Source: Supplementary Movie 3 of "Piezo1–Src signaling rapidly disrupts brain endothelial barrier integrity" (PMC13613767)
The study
The authors use cultured human brain microvascular endothelial cells (HBEC-5i line) to ask what activating the mechanosensitive calcium channel Piezo1 does to the cell layer and its signalling. Yoda1 is a chemical agonist of Piezo1; saracatinib inhibits Src-family kinases.

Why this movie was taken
It is the inhibitor condition in a set of three live-cell recordings: control cells, cells with Yoda1 (15 µM), and, here, cells with Yoda1 (15 µM) plus saracatinib (5 µM). It is a single greyscale panel of a cell layer that looks like transmitted light; no fluorescent marker is mentioned, and the imaging details are in a supplement not seen here. In the paper's other assays saracatinib was added immediately before Yoda1; when the drugs were added relative to the first frame is not known. No clock is printed. The control recording lasted 40 min; the duration and frame interval of this one are not stated. Scale bar 100 µm.

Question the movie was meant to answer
With both drugs present, do cell shape and the borders between neighbouring cells change over time, and if so, when and how?

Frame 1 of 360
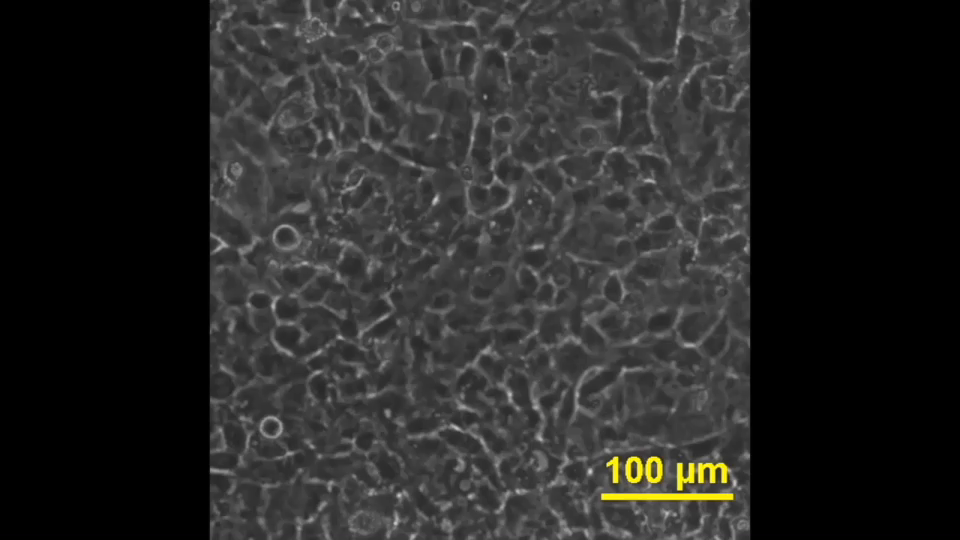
These human brain microvascular endothelial cells form a crowded, essentially confluent sheet, the cultured counterpart of the capillary wall of the blood-brain barrier. In such a layer, cadherin and tight-junction proteins hold neighbours together, and the junctions are anchored to cortical actin. Barrier integrity depends on adhesion and spreading balancing actomyosin tension.

Piezo1 opens when the membrane is stretched and admits calcium; Yoda1 favours its open state without added force. In other endothelia, calcium entry can raise myosin contractility, and Src-family kinases can phosphorylate junction and focal-adhesion proteins, loosening contacts. Saracatinib blocks those kinases, so this recording tests whether shape and border changes under Yoda1 need Src activity.

At this first time point the cells still tile the surface: dark polygonal bodies, mostly about 20–30 µm across among some broader, flatter cells, meet along bright, branching borders, with no obvious large bare area. The contrast is optical, probably phase, so bright borders show thickness and edge relief rather than junction protein, and narrow gaps could go unseen. A few ring-edged round bodies are probably loosely attached, dividing or dying cells. Because the drug timing is unknown, this is a reference state, not necessarily an untreated one.

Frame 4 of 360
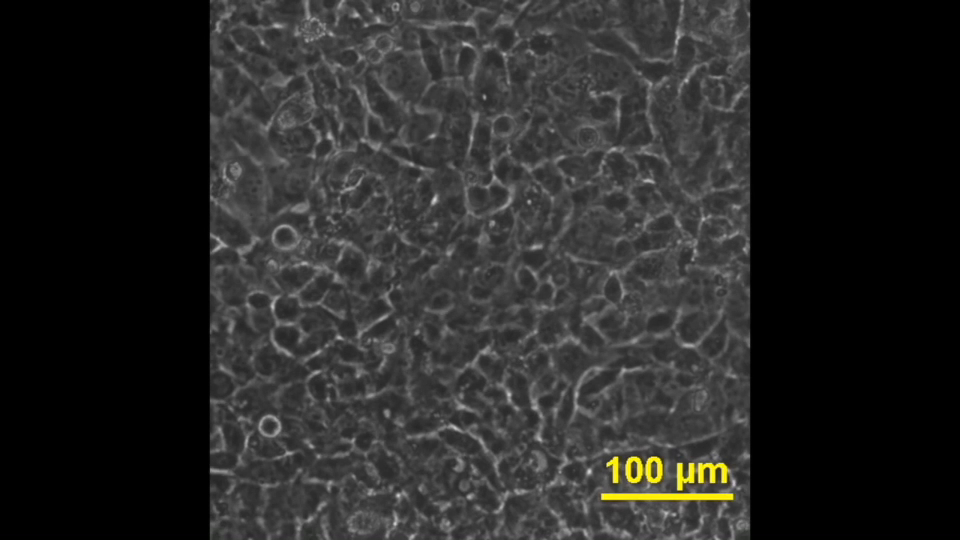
The endothelial sheet holds its arrangement over these first few frames: the same cells keep the same neighbours, the polygonal groups and long branching borders stay in register, and no cell visibly retracts, rounds up or opens a gap. Junctional adhesion and actomyosin tension therefore remain balanced at the scale this contrast can resolve. Borders and cell interiors look crisper, but this happens across the whole field at once and probably reflects focus or video compression, not stronger junctions or cell thickening.

One small ring-edged body, roughly 10 µm wide, becomes distinct over the crowded cells beside a straight border while that border stays put. It could be a bleb or loose debris settling on the layer, and a single case says nothing about a drug response.

This stability cannot yet be credited to saracatinib: the interval is only three frames of unknown length, and Piezo1-driven calcium signalling could already be under way without changing cell shape.

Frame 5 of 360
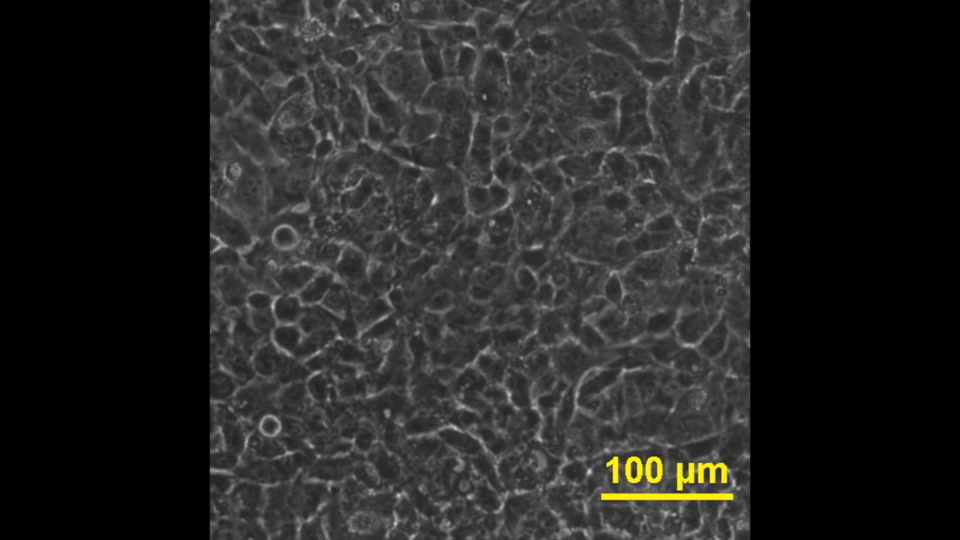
The endothelial sheet is still mechanically quiet: over this single step, no cell visibly contracts or spreads, no neighbours part, and no border moves. In the crowded group of small polygonal cells, each dark cell body keeps its outline and the three-way corners where cells meet stay put. These corners are informative because contractile pull often opens gaps there first in other endothelial layers.

Only loosely held material changes. A small oval body over the sheet tilts and looks rounder while the cells around it do not deform, so it is probably turning in the medium rather than budding from a cell. The larger ring-edged bodies keep their size and place, and their rims dim slightly all together, which is a video refresh and not a response of those cells.

One interval is too short to separate Src inhibition from a response that has not yet begun, so this only extends the baseline.

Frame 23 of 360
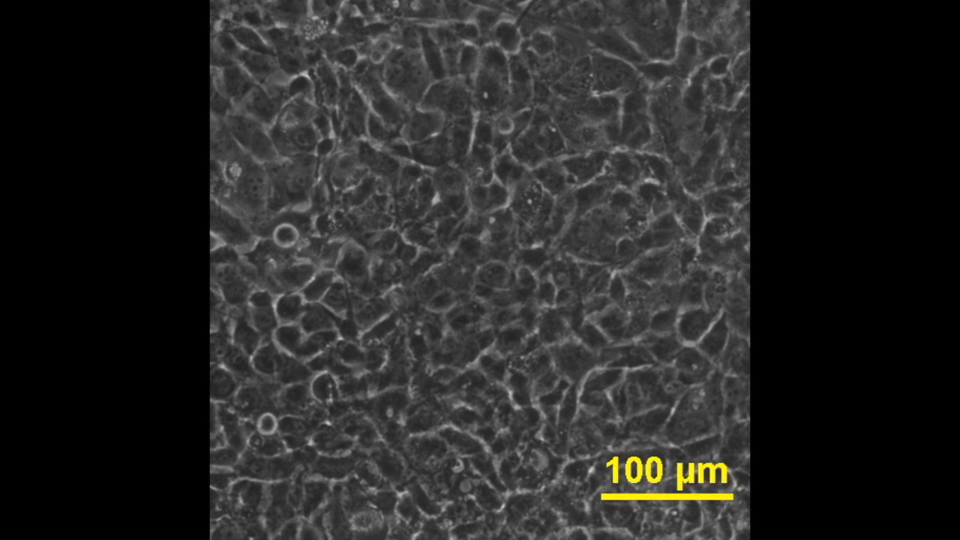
The endothelial sheet is now remodelling locally while remaining continuous: individual cells alter their shape and edges, but most neighbours keep their places and no wide gap opens. Near the group of small polygonal cells, one cell gains a bright, rounded outer edge, suggesting it is drawing up and thickening. A few other cells elsewhere also look rounder and more sharply bordered.

Such patchy change fits actin-driven edge movement alongside local contraction, and confluent endothelium does this without drugs. It therefore cannot be assigned to Piezo1, nor the retained continuity to Src inhibition.

The small oval body over the layer proves to be loose. It turns and blurs as it drifts roughly 35 µm across the narrow, bar-shaped cell, whose outline is unchanged once it has passed. By the end it lies over a small dark profile with a bright margin just beyond that cell, which was clear until then. The profile's late fading is therefore probably cover from above, not neighbours spreading into the spot or a gap closing.

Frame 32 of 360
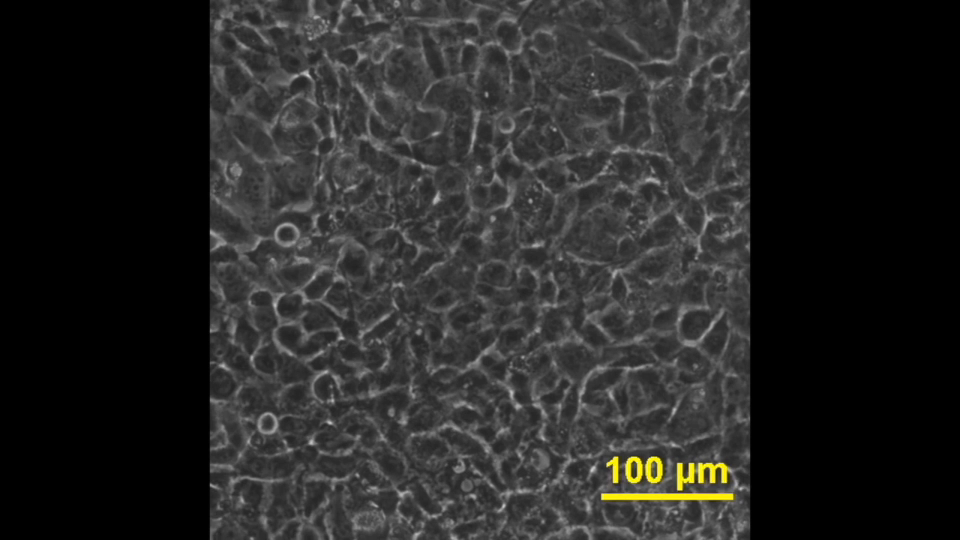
The endothelial sheet settles into slow, small-scale adjustment, with no sign of a coordinated contraction. The small polygonal cells keep their neighbours and three-way corners, and no opening appears between them. The cell that had gained a bright, rounded outer edge keeps that shape without rounding further, detaching or dividing. Its thickening therefore looks like a partial, stable change rather than the first stage of cell loss. A dark, star-shaped profile with a thin straight extension also persists beside the group, probably a narrow cell held between its neighbours, although a slender gap could look the same.

As the drifting body moves off, the small dark profile beyond the bar-shaped cell begins to show again with its bright margin in about the same place. Whatever it is, a narrow cell or a slot between neighbours, it seems to have survived unchanged beneath. The diamond-shaped cell elsewhere keeps its outline. That stability fits preserved junctions under Src inhibition, but equally an undeveloped Yoda1 response or ordinary turnover of a confluent layer.

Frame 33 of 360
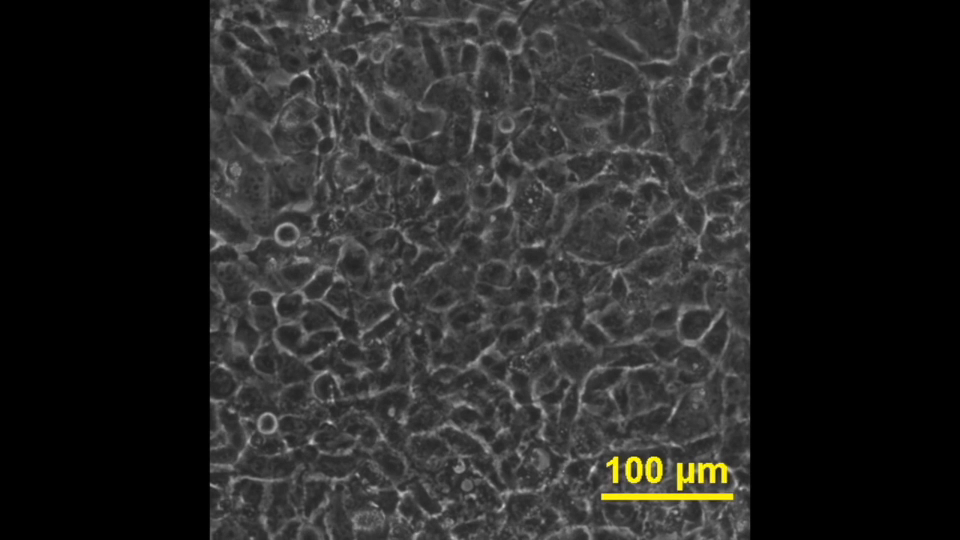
The endothelial sheet makes no visible mechanical response over this single step. Beside the end of the narrow, bar-shaped cell, a dark profile of roughly 10 by 20 µm with a bright crescent along one side becomes fully distinct. It is the same profile that stood there, with the same crescent, before a loose body drifted across it, so its return shows the cover clearing and not a new contraction, edge retraction or gap. It appears in one step because video compression can release a slower change all at once.

The profile itself may be a narrow cell with one raised margin or a slender opening between neighbours, and this contrast cannot separate the two. Either way it predates this moment by most of the recording so far. The bar-shaped cell and the small polygonal group keep their outlines, so there is no sign of pull spreading from this spot. Nothing here can be assigned to Piezo1 or to Src inhibition.

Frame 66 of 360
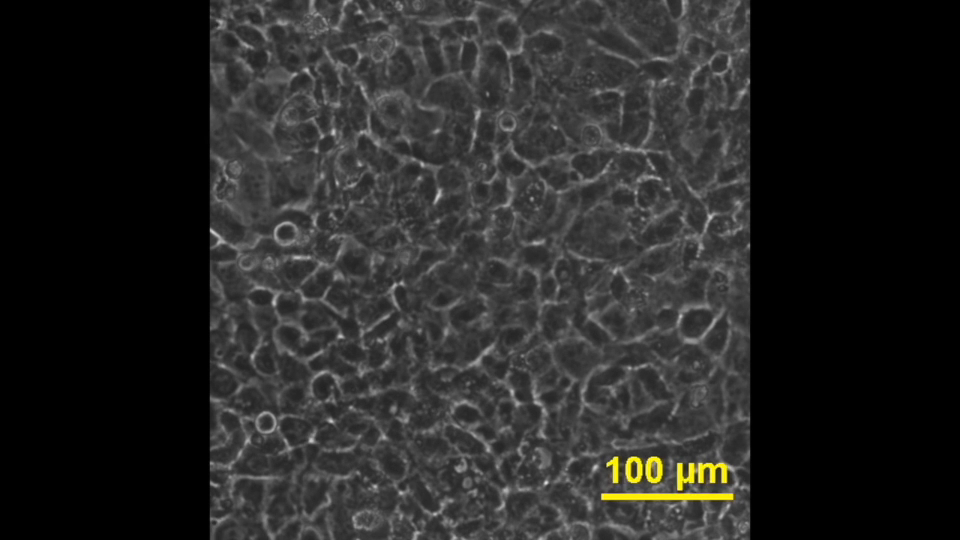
Scattered endothelial cells are drawing up into more compact, sharply bounded shapes, while the sheet as a whole stays continuous. In the upper sheet one cell changes from a pale ringed outline to a dark oval, and a broad, pale cell nearby darkens and narrows. The cell with the bright, rounded outer edge below the small polygonal group becomes more completely ringed. These cells are probably thickening as cortical tension rises. The change is not sheet-wide: overall contrast between cell bodies and borders does not increase, and a long thin line beside the ringed cell fades.

The small polygonal cells largely keep their neighbours and three-way corners. In the upper-left sheet, however, a smooth, pale patch about 15 µm across lies between cells and lacks the texture of its neighbours. It may be a small gap or a very thin cell edge.

Small ring-edged bodies also appear over the sheet; one beside the polygonal group wanders while the cells below stay put, suggesting floating material or a detached bleb. Another, over a broad cell farther up, could be a surface bleb. Compaction of single cells despite saracatinib would fit a Src-independent contractile response, but ordinary remodelling could also produce it.

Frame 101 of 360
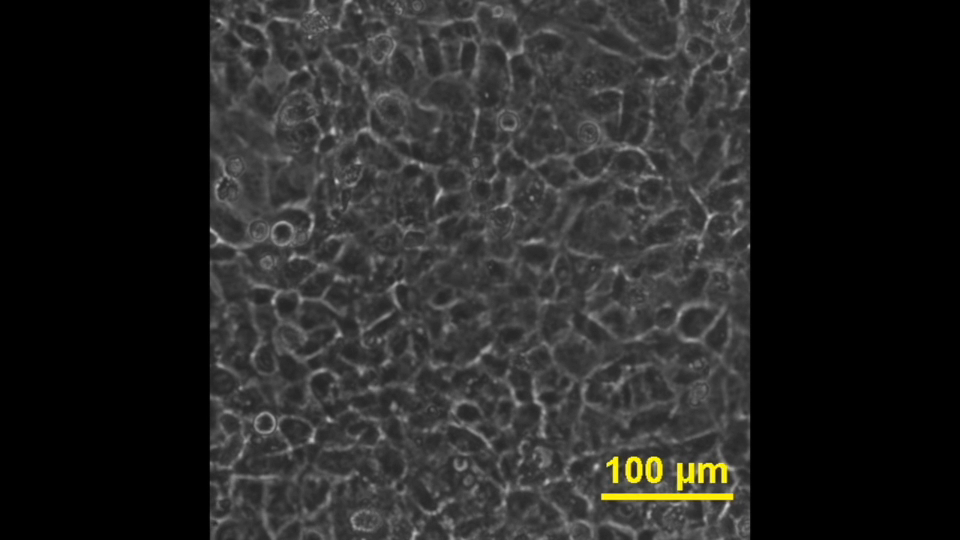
The endothelial sheet keeps remodelling cell by cell, without general contraction. The clearest candidate for a parting between neighbours is the smooth, pale patch in the upper-left sheet, which lengthens from roughly 12 to 25 µm as the cell edges around it draw back. Its lack of cell texture suits a small gap, but a thin, spread cell edge would look similar without a junction or membrane label.

In the small polygonal group, one dark cell gradually turns paler and gains an inner contour from about the middle of the interval, while its surrounding borders mostly stay put. It may be flattening, raising a bleb or being overlapped by a neighbour; a local height change is likelier than a focus shift, because adjacent cells stay dark. The ringed cell below this group opens along its lower edge and lengthens downward. In the upper sheet, one ringed cell loses its bright rim while another gains a broader, arched border. These opposing changes fit local shifts between cortical tension and spreading.

A small oval body also takes shape between cells near the middle-left of the sheet, probably a weakly held cell or fragment. None of this can be credited to Src inhibition or to Piezo1 from this sheet alone.

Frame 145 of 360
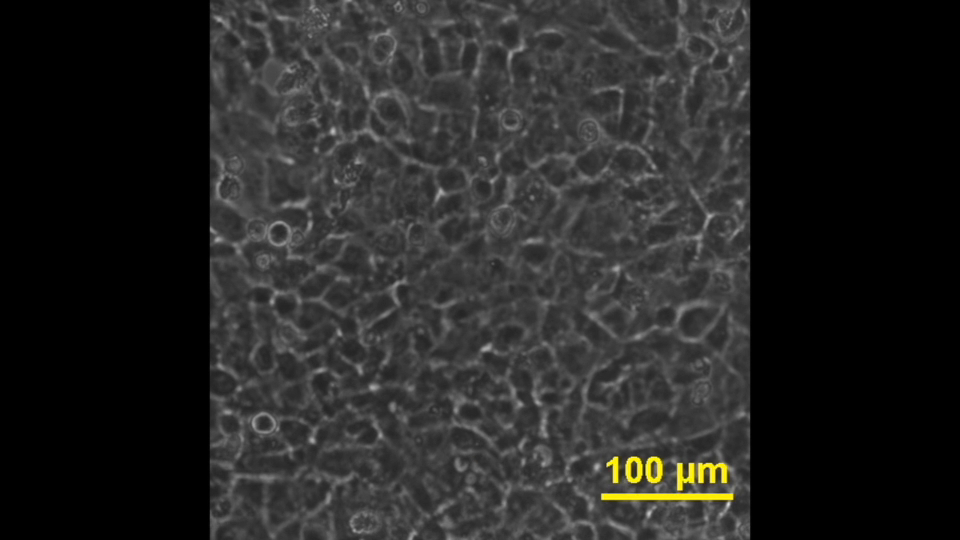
A single endothelial cell in the upper-left part of the sheet appears to be dying. Its dark body first shrinks and pulls about 10 µm toward one side within two or three frames, then bulges into rounded lobes, and within about ten frames of the start is a granular mass, roughly 30 µm long, that stays in place. Contraction followed by blebbing fits apoptosis, in which actomyosin, driven by cleaved ROCK1 in fibroblasts, forcefully contracts the cell and raises blebs [PMC8087448]. Lytic death is also possible, and without a death marker neither is proven.

The smooth pale patch beside it was there beforehand. The dying cell briefly covers it, and it then reappears slightly longer, with a clean, rounded edge. The cell's withdrawal may have widened a small gap, although a thin flat cell there cannot be excluded.

Similar granular bodies elsewhere may be earlier deaths. Farther down, a small body repeatedly changes outline between still neighbours, probably a loosely held cell that turns or blebs. The nearby large ringed cell gains a darker centre and a firmer edge.

Most other borders hold position, though many soften together, probably from focus drift. One death cannot be assigned to Yoda1 or saracatinib.

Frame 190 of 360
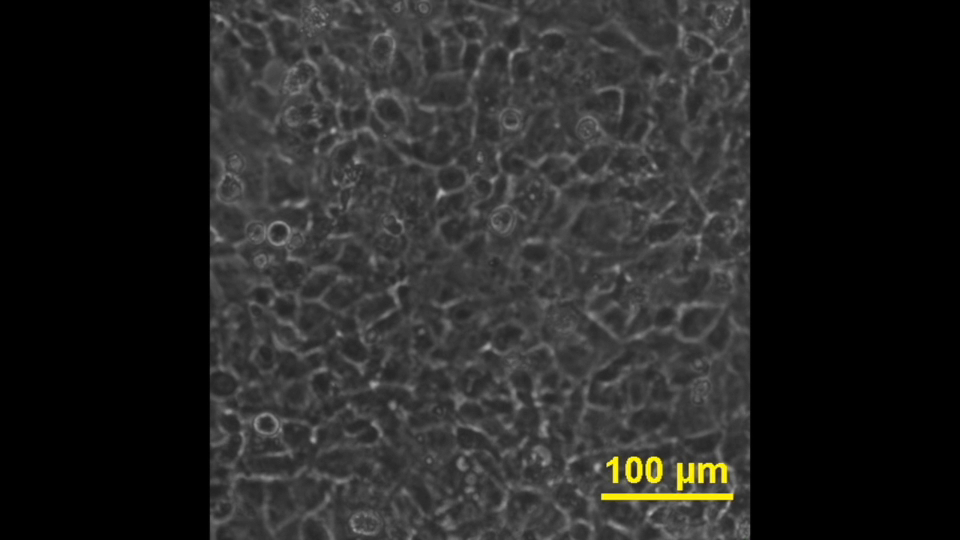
The endothelial sheet stays largely joined while loose or weakly held material moves over it. The small shape-changing body fades from view, then reappears as two joined lobes, one dark and one pale, after shifting about 20 µm, while nearby borders barely move. A persistent bleb on a rounded cell, or two stuck fragments, would look like this, and its shift suggests it is only weakly anchored. Late in the interval two granular bodies, each about 20-30 µm across, drift across the central and lower sheet and leave the borders beneath unchanged, so they are probably dead cells or debris carried by flow.

The dead or dying cell in the upper-left part remains as a granular mass, and the smooth pale patch beside it persists at about 15 by 25 µm. If it is a gap, neighbours have not resealed it. In the small polygonal group the dark, star-shaped profile is lost from view, and in the upper right a cell's arched border loses its continuous bright rim, probably as edges flatten, though this contrast cannot tell whether a junction weakens.

Most other cells keep their neighbours, and no retraction spreads across the layer. Whether Yoda1 drives any of these local changes is unresolved.

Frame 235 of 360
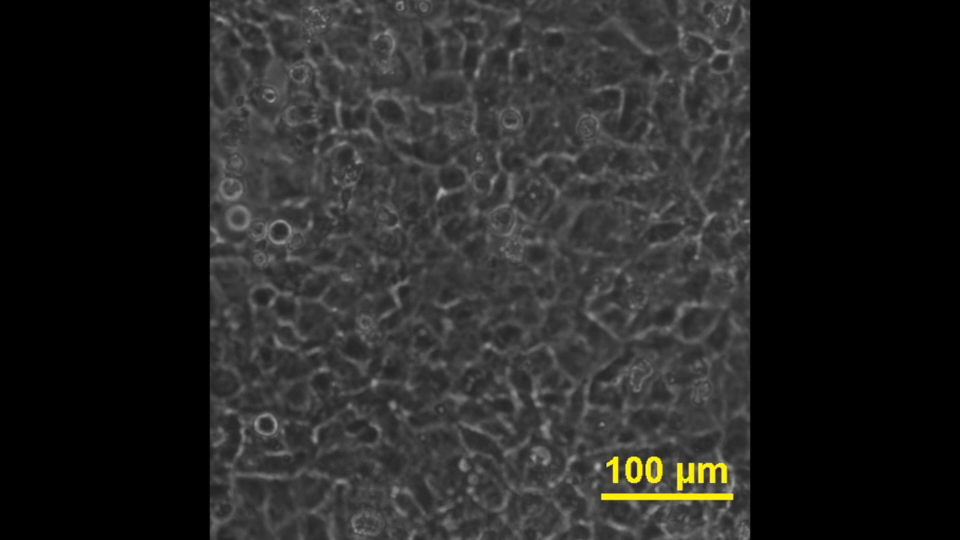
The endothelial sheet keeps its architecture while more loose bodies pass through the medium above it. Granular bodies, mostly about 20 µm across, cross the lower-right sheet one after another and travel in the same general direction, while the diamond-shaped cell and the junction lines beneath them hold position. Convection probably carries them, and attached blebbing cells would not relocate so freely. Two round, ring-edged bodies also arrive near the left edge late in the interval. The two-lobed body near the middle-left stays a pair of one dark and one pale lobe and moves less than 10 µm, so its shape is now stable.

The dying upper-left cell gives up its broad granular mass and by the end is a smaller ringed remnant, probably through shedding or compaction. The smooth pale patch beside it remains, so neither spreading neighbours nor the shrinking corpse has visibly filled that spot. A few cells change locally: in the lower-left sheet one gains a rounder bright rim, while nearby borders fade, perhaps by flattening or focus drift.

Adhesion across most of the layer thus still appears intact at this resolution. The loose bodies' origin is unseen, so they do not measure drug toxicity.

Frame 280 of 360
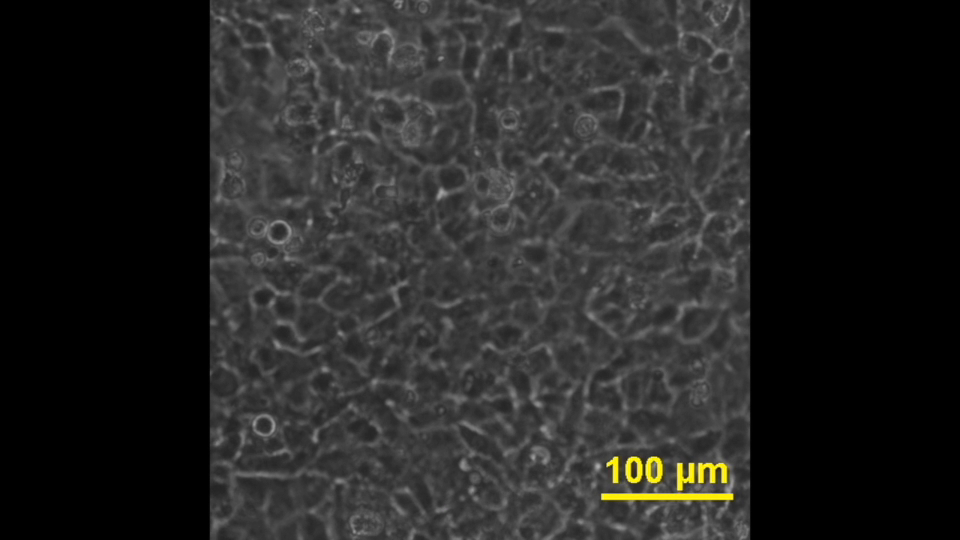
The endothelial sheet keeps its junctional architecture while the loose bodies above it move through. One granular body, about 20 µm across, drifts steadily from the lower-right sheet toward the centre, covering nearly 200 µm as the diamond-shaped cell and the borders it crosses hold still. The narrow cells it had covered are still joined once it leaves. The round, ring-edged bodies near the left edge leave faster, probably higher in the medium. This supports dead cells or fragments carried by flow, not new blebbing in the layer.

The two-lobed body creeps about 20 µm and turns through more than half a revolution, keeping one dark and one pale lobe throughout. Its changing outline is therefore rotation of a fixed pair, probably a detached cell with a persistent bleb or two stuck fragments moved by flow, with no lobe seen to extend or retract.

In the small polygonal group, the spot where a cell had turned pale again holds a compact dark profile, so height changes there can reverse. The dying upper-left cell remains as a granular remnant beside the smooth pale patch, which still looks open. Preserved adhesion elsewhere is consistent with Src inhibition, but does not by itself show that Src mattered.

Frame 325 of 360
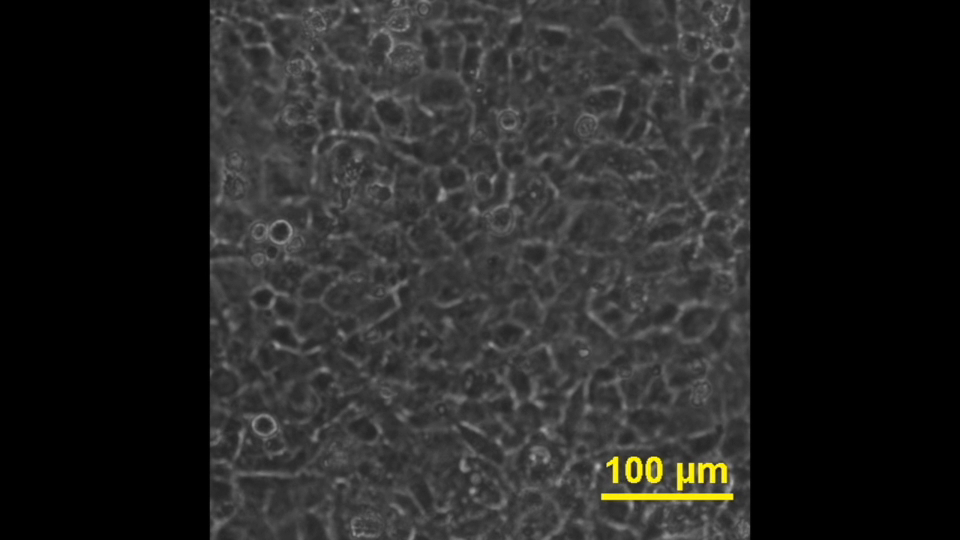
The endothelial sheet still holds together, and the most conspicuous activity is a loose body turning above or between its cells. The two-lobed body swings through about another half revolution and jiggles back and forth, yet shifts only a few micrometres while other loose bodies drift past. Its dark and pale lobes keep their sizes and stay joined, so this supports passive tumbling of a tethered or trapped cell or fragment, and gives no evidence of repeated blebbing or active contraction.

The granular body over the central sheet moves away toward the top, probably tumbling as its outline narrows, and a second one leaves the upper sheet early on. Both uncover cells with complete outlines, so they were hiding borders rather than breaking them.

Beside the dying upper-left cell, the smooth pale patch narrows to roughly half its width. Neighbours may be spreading into it, which would be resealing if it is a gap, although softening focus blurs its edges. In the upper right, the cell with the arched border ends with a smaller, fainter ring and may have flattened or partly retracted.

No coordinated retraction appears this late, though this alone cannot be credited to Src inhibition.

